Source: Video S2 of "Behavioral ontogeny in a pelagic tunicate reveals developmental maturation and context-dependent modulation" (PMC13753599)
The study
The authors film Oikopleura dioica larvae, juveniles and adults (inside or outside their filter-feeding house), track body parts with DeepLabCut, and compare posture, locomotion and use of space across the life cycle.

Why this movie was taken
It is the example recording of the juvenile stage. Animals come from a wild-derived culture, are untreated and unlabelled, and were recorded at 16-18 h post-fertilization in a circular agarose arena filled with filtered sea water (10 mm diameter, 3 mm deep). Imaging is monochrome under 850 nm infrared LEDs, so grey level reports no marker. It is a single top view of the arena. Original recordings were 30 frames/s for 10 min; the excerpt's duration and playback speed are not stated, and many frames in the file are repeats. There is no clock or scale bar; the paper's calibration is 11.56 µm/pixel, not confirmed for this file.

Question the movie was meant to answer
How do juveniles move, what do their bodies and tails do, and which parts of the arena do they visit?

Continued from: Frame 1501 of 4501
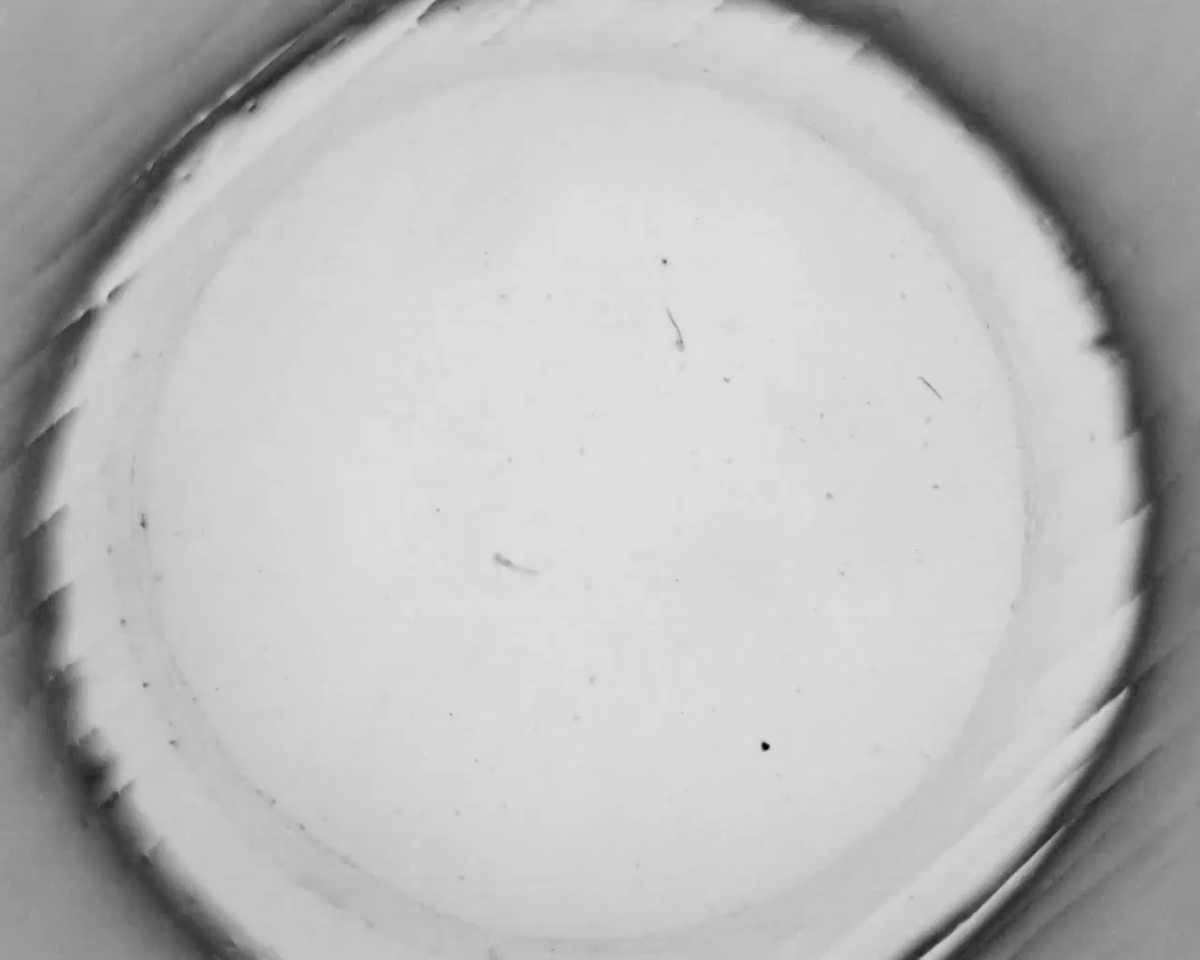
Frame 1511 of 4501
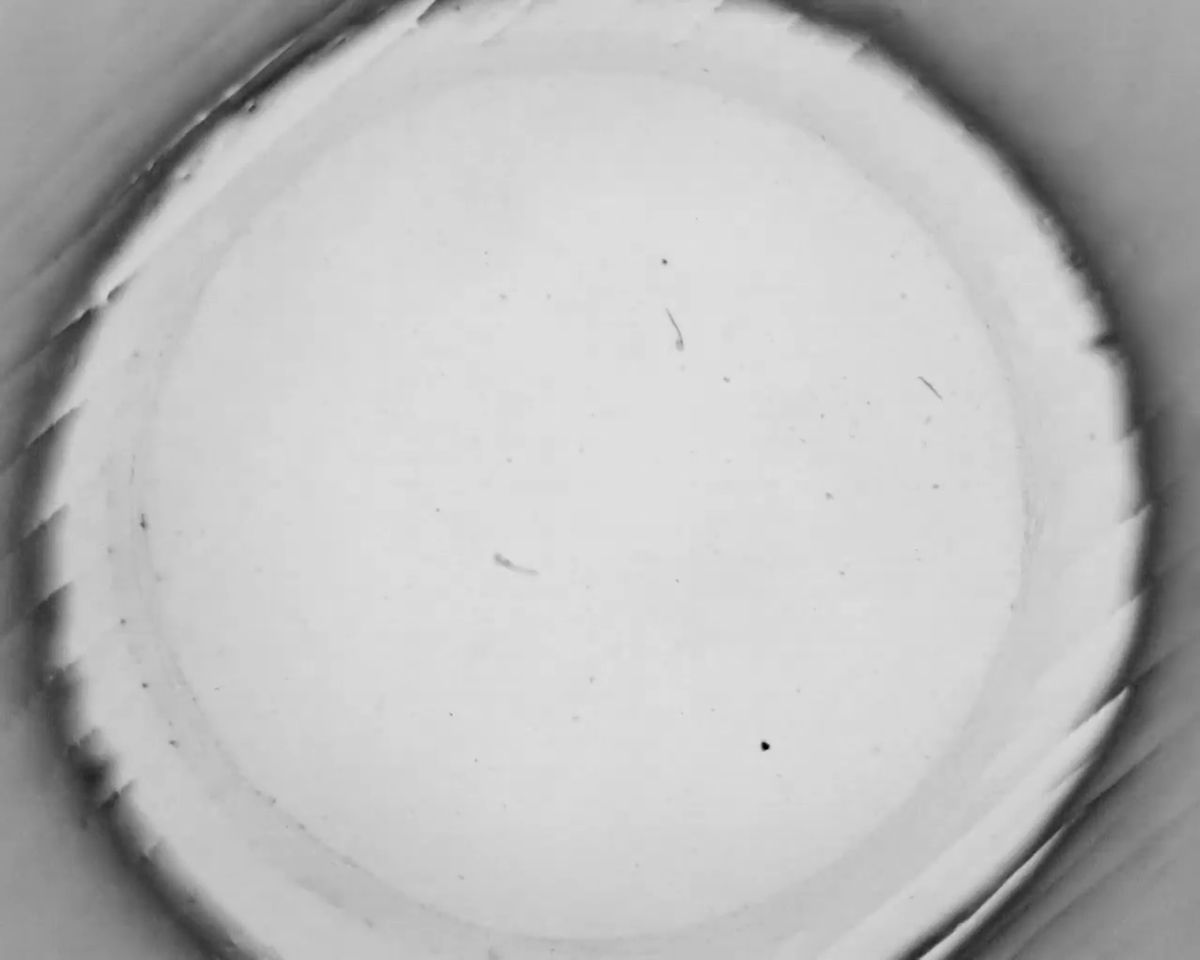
All three juveniles stay parked, with no swimming bout and no posture change beyond frame-to-frame flicker. The long-bodied animal holds its gentle curve after its recent turn, and the upper one keeps its slender tail slightly bent close to the rounded trunk. Their tail motors are probably silent, with the notochord's stiffness holding each tail extended, although weak steady muscle tone could also maintain these bends.

The juvenile near the lower wall remains a compact dark spot, so its earlier gradual darkening has levelled off, at least briefly. It has probably stopped drifting through depth and may be resting on the arena floor, still tipped so that its tail is hidden from above; a top view cannot confirm this. Because many frames in the file are repeats, this short stretch says little about how long juveniles rest between bouts.

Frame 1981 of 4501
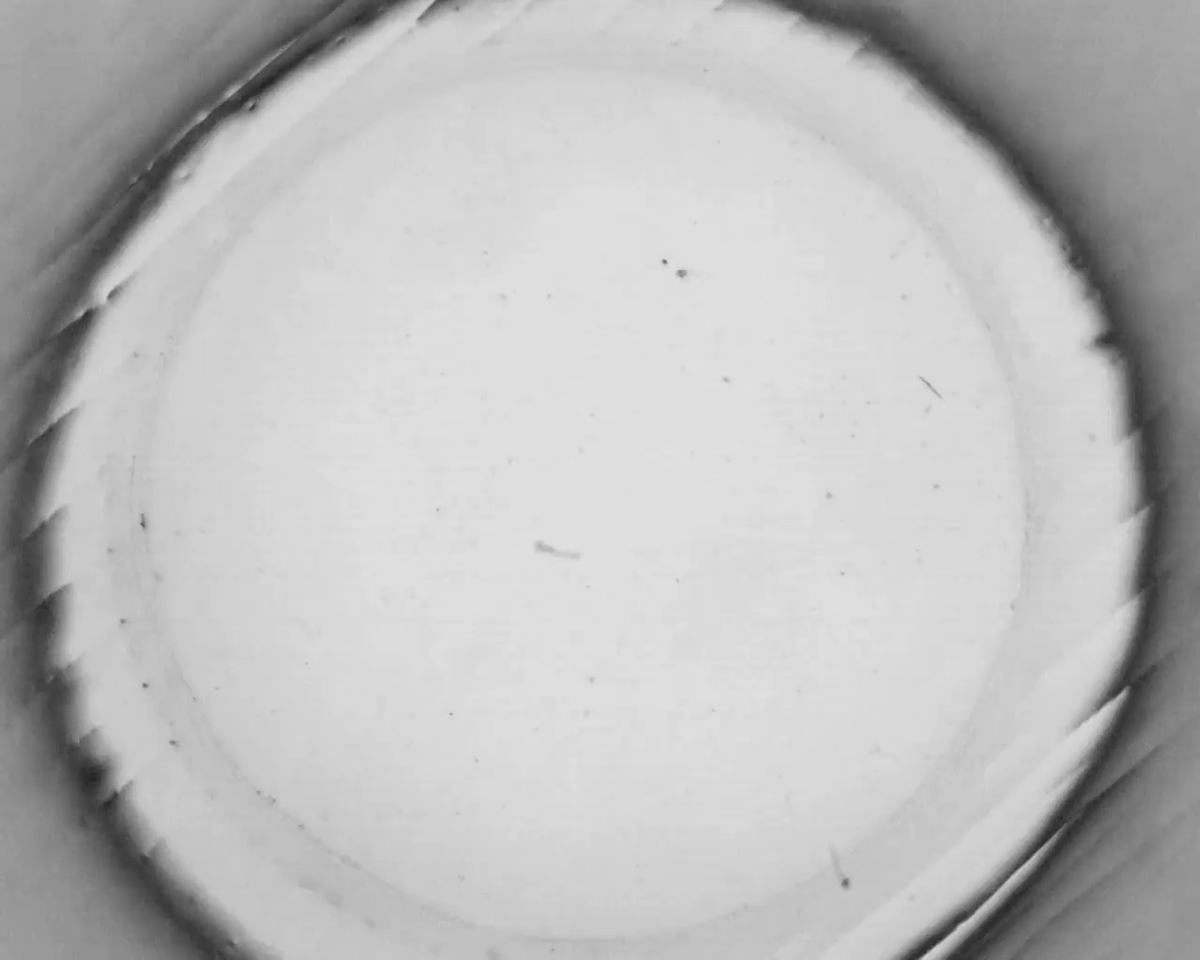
All three juveniles keep alternating brief bouts with rests, but one now uses much more of the arena. The lower juvenile first travels about 1.4 mm and stops with its tail fully visible. It then drifts about 0.25 mm while its body turns slowly through some 40°, its visible length falls from about 0.54 to 0.4 mm and its tail arches. Such slow turning is probably passive tipping plus weak muscle tone, not swimming. A second bout carries it about 1.75 mm to the arena margin, the first clear visit there by any of the three. Its tail points back into open water and fades toward the tip, so the body is probably tilted.

The long-bodied juvenile swims two loops of about 2.3 and 3 mm, each ending within 0.4 mm of its start with the body turned only about 30°. The circling again cancels most of its travel. The upper juvenile swims about 1.3 mm for 0.5 mm net, rests extended, then makes a run of short jerks close together with its tail bent in several directions, which shift it about 0.4 mm, and a small further move that leaves it compact with its tail faint. The jerks overlap the lower animal's swim to the margin, but the earlier bouts start separately. No beat rate is resolved.

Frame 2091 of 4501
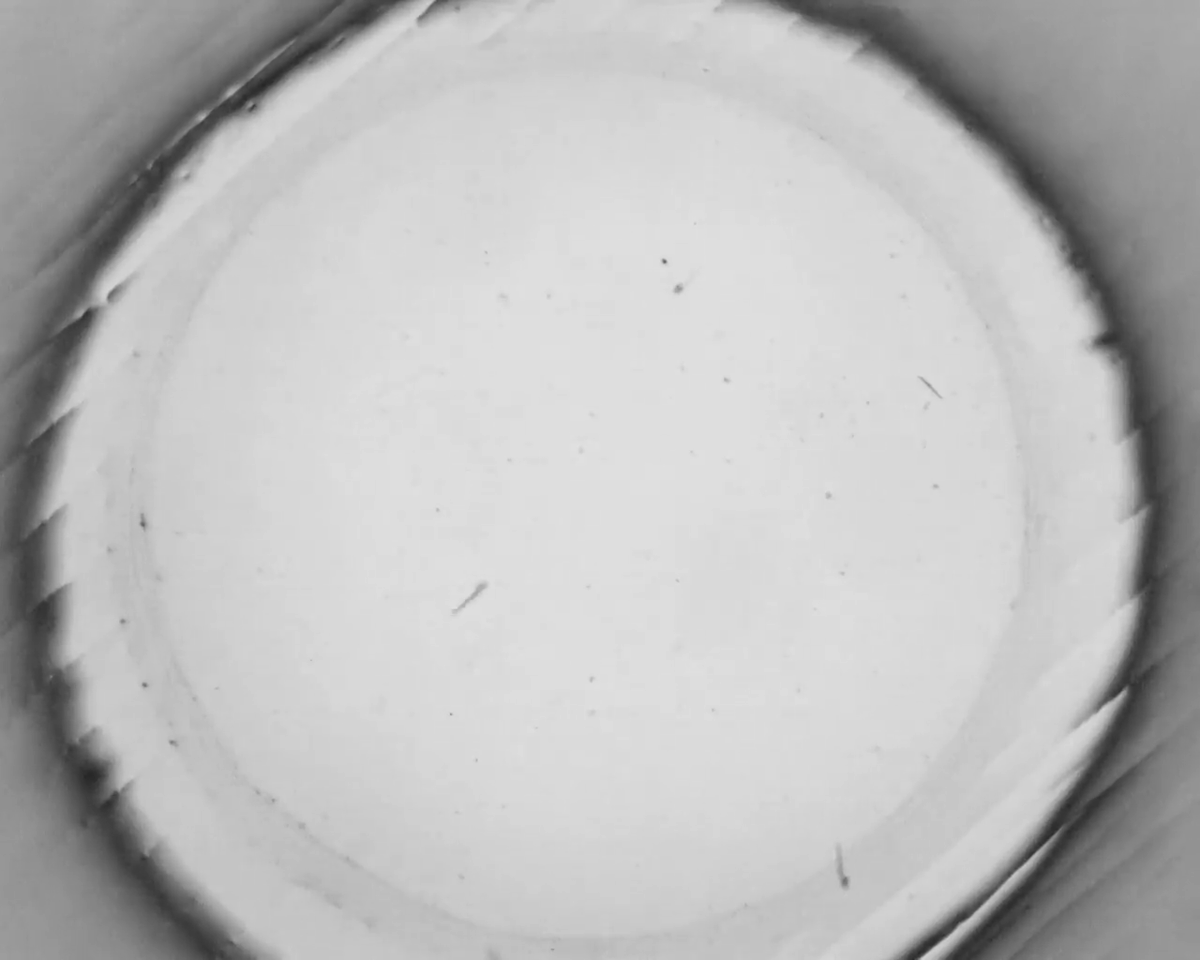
The long-bodied juvenile makes a longer swim than its recent loops, while the other two mostly rest. It holds still at first, then over about 40 frames covers at least 3.4 mm, bending into C- and S-shapes and circling as far as 1.2 mm from its start. It stops nearly straight, about 1 mm away and facing some 125° from before. Over two thirds of the path was spent turning, so strong bends in its tail steer as well as propel it. It now looks slightly darker and sharper, so the bout may also have changed its depth.

The upper juvenile makes small shifts of about 0.15-0.3 mm, earlier than this bout, then parks with only a faint tail visible. The juvenile at the margin keeps its trunk in place as its tail slowly swings about 10° and darkens toward the tip. This supports the earlier view that its body was tilted: it is probably levelling passively, though weak tail muscle activity is possible. No beats are resolved.

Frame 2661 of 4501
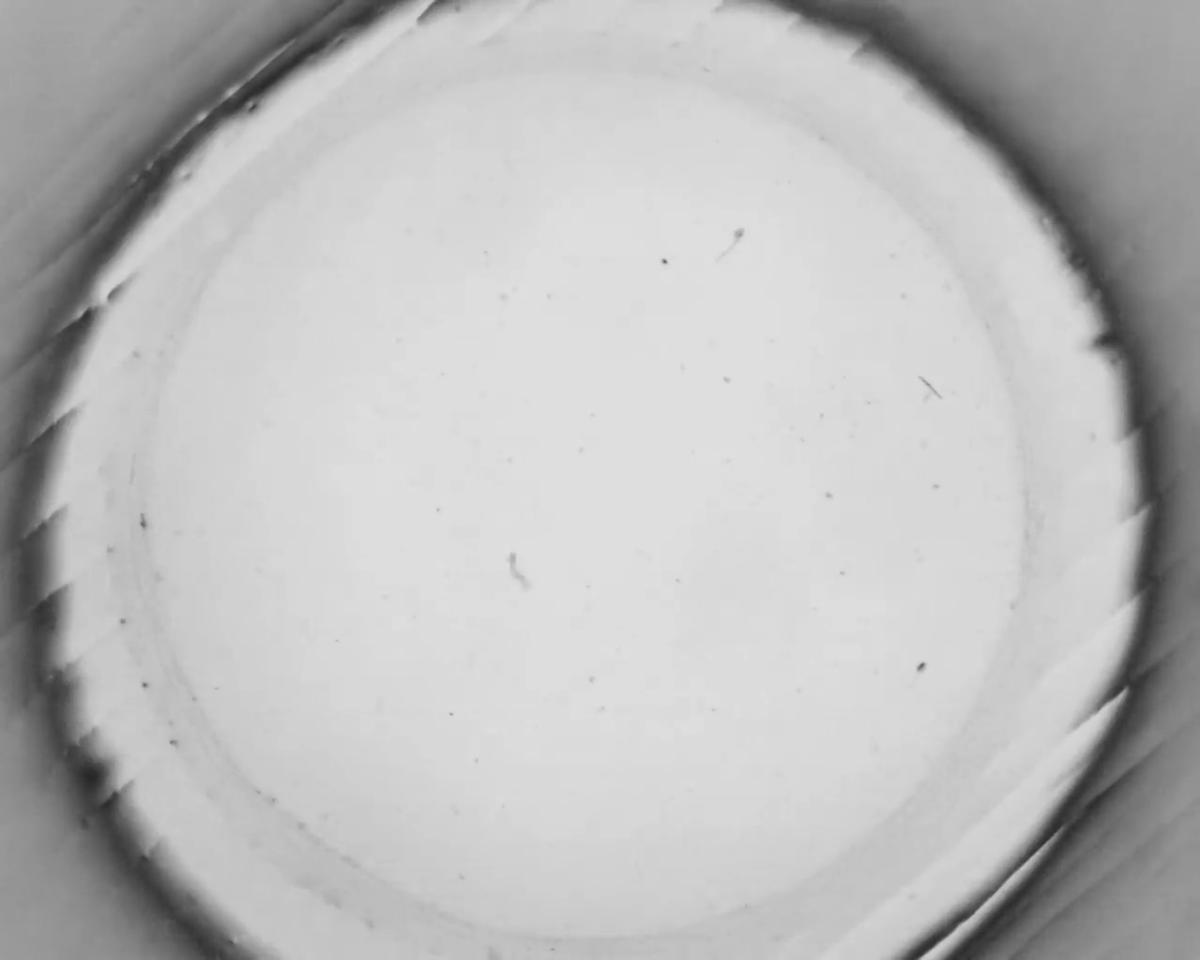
The marginal juvenile leaves the wall, so its visit was a temporary stop. While parked it drifts about 0.25 mm inward, and its tail shortens to a faint streak, then reappears arched. The earlier levelling therefore did not last; the body probably keeps tipping back and forth. It next swims about 2.4 mm into open water, its longest relocation so far, and parks compact with its tail nearly hidden.

The upper juvenile swims about 1.8 mm, landing about 0.85 mm away with its tail hidden, and stays compact through a long rest. Its tail comes back into view only through another bout, a 1.4 mm loop that ends within 0.2 mm of its start with the tail extended. Swimming as well as slow tilting can therefore level the body. The long-bodied one swims two loops of about 3-3.5 mm that move it only 0.5-0.8 mm each, hooked and S-shaped on the way, and is bent in the middle of a third bout as the stretch ends.

The marginal animal's arch formed slowly at rest before it left, while the long-bodied one's hook belongs to active swimming, so the two bends probably have different causes. Its first bout overlaps the upper one's, and the lower animal leaves just as its second ends, so bout times are not always well separated.

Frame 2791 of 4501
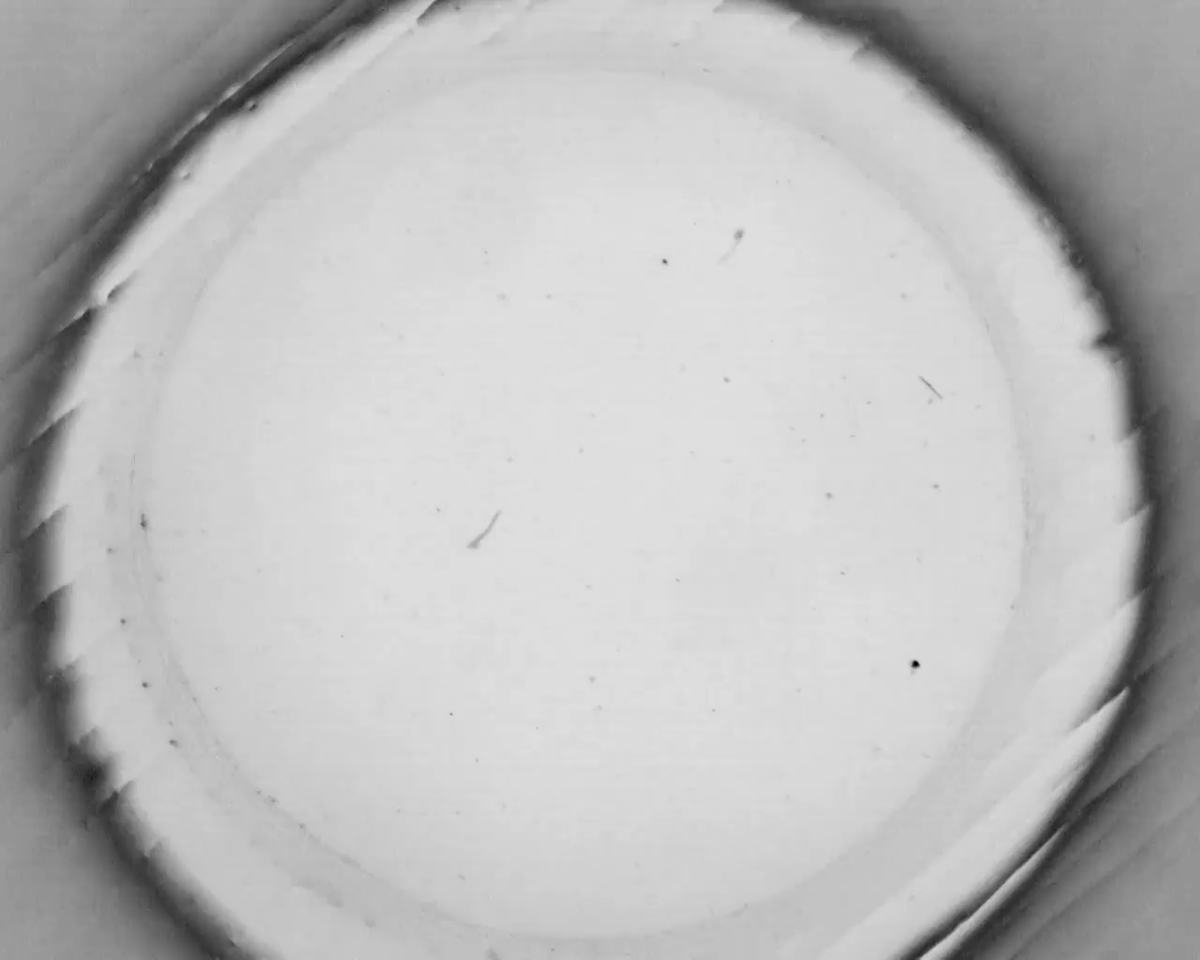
The long-bodied juvenile finishes a brief bout and then rests, while the lower juvenile changes posture slowly without swimming. The long-bodied one goes from bent to almost straight about 0.5 mm away, facing a new direction, and holds that place with only a slight curve returning to its tail. Its muscle bands probably relaxed and the notochord re-straightened the tail. The earlier bent pose was therefore probably caught mid-bout and not at rest, though no beats are resolved.

The lower juvenile, parked since leaving the wall, creeps only about 0.07 mm as its slightly elongated, paler body gathers into a round, very dark spot with barely a trace of tail. Nearby specks stay put, so no general current is carrying it. It darkened gradually after an earlier swim too, so the resting body probably tips toward the vertical again, perhaps settling into focus. Weak tail activity could contribute.

The upper juvenile keeps its trunk and tail in place throughout.

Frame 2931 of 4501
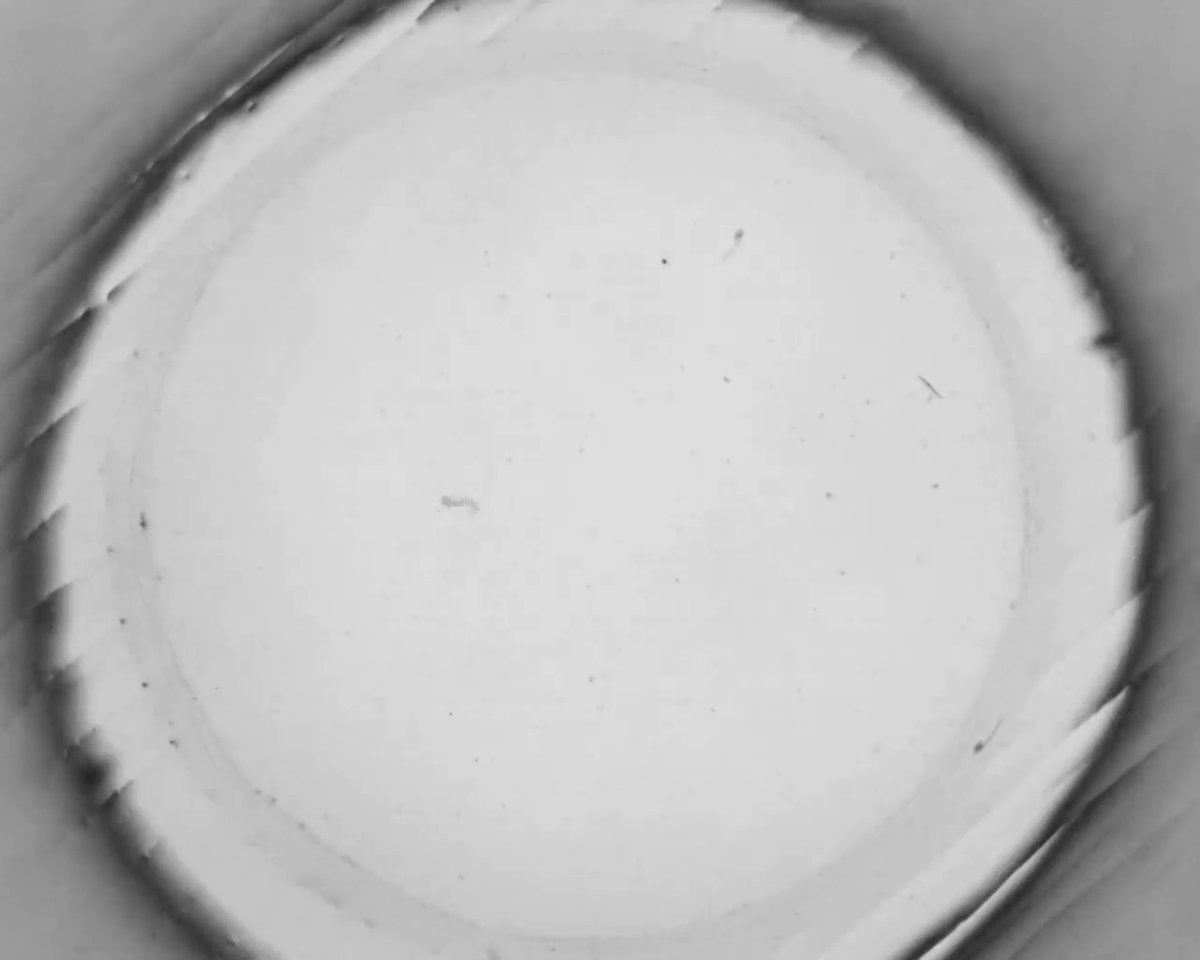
The lower juvenile returns to the arena margin, while the long-bodied one has just been caught moving. The lower animal first stays as a round dark spot. It then swims about 2.3 mm in some 30 frames, beginning with a curled, paler body, running out to the wall and doubling back along it. It parks at the margin about 1.2 mm from its start with its slender tail extended and its full length of about 0.54 mm in view. Swimming, not slow tilting, brought it out of its upright rest, and the notochord probably straightens the tail when the motor stops. It then holds still with its tail steadily visible. A second visit to the margin suggests repeated use of it, but not a preference.

The long-bodied juvenile rests until late, with slightly more tail curve, then is about 0.5 mm away and turned some 65°. It has just begun a bout, and its pale, wavy tail probably records an active bend travelling along it, though blur and depth could contribute. The two bouts are clearly separated in time and the upper juvenile stays parked, as independent triggering would predict.

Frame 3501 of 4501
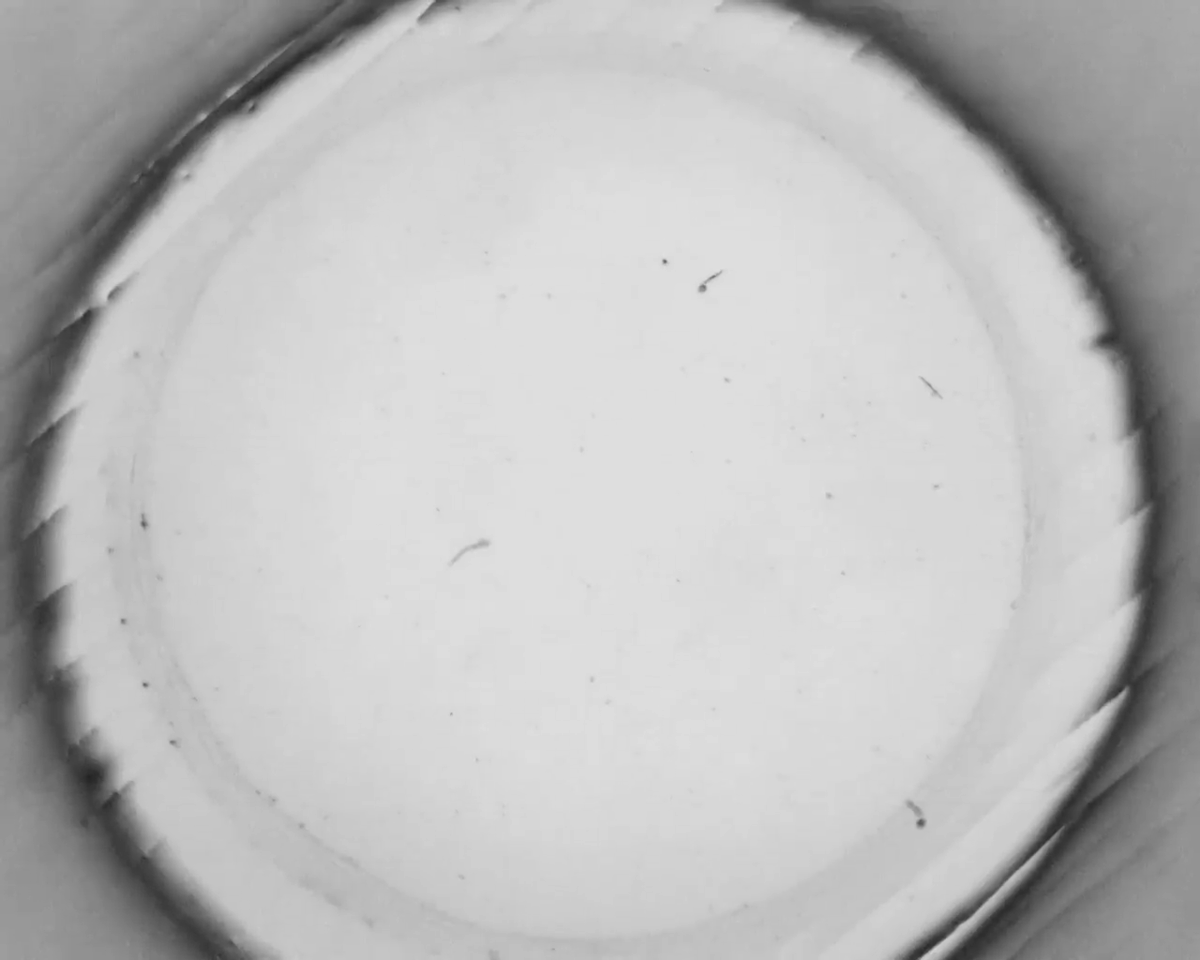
The lower juvenile now works along the arena margin instead of leaving it. Near the wall its trunk drifts only about 0.2 mm while the tail fades, probably as the resting body tilts. One bout then carries it about 1.5 mm along the wall and leaves its tail straight. Some 30 frames later a single quick flick, with only about 0.2 mm of travel, swings the tail across to the other side, still nearly straight. The arch appears only afterwards and deepens slowly while the animal is parked and its visible length shortens. It is therefore not left over from the bout; slow one-sided muscle tone, or the tilt of a curved tail, could produce it. The wall may simply confine its swimming, so this is not yet wall preference.

The long-bodied juvenile finishes its bout straight, rests, then swims another loop of about 2.4 mm that ends 0.4 mm away, turned roughly 100°. It rests again while a gentle curve returns to its tail. The upper one swims about 1.9 mm for 0.5 mm net, loses sight of its tail while parked, then swims 1.4 mm and lands nearly 0.5 mm away with its tail redirected and clearly visible.

The first moves run close together, the long-bodied one first, then a small shift by the lower one, then the upper; later bouts come separately.

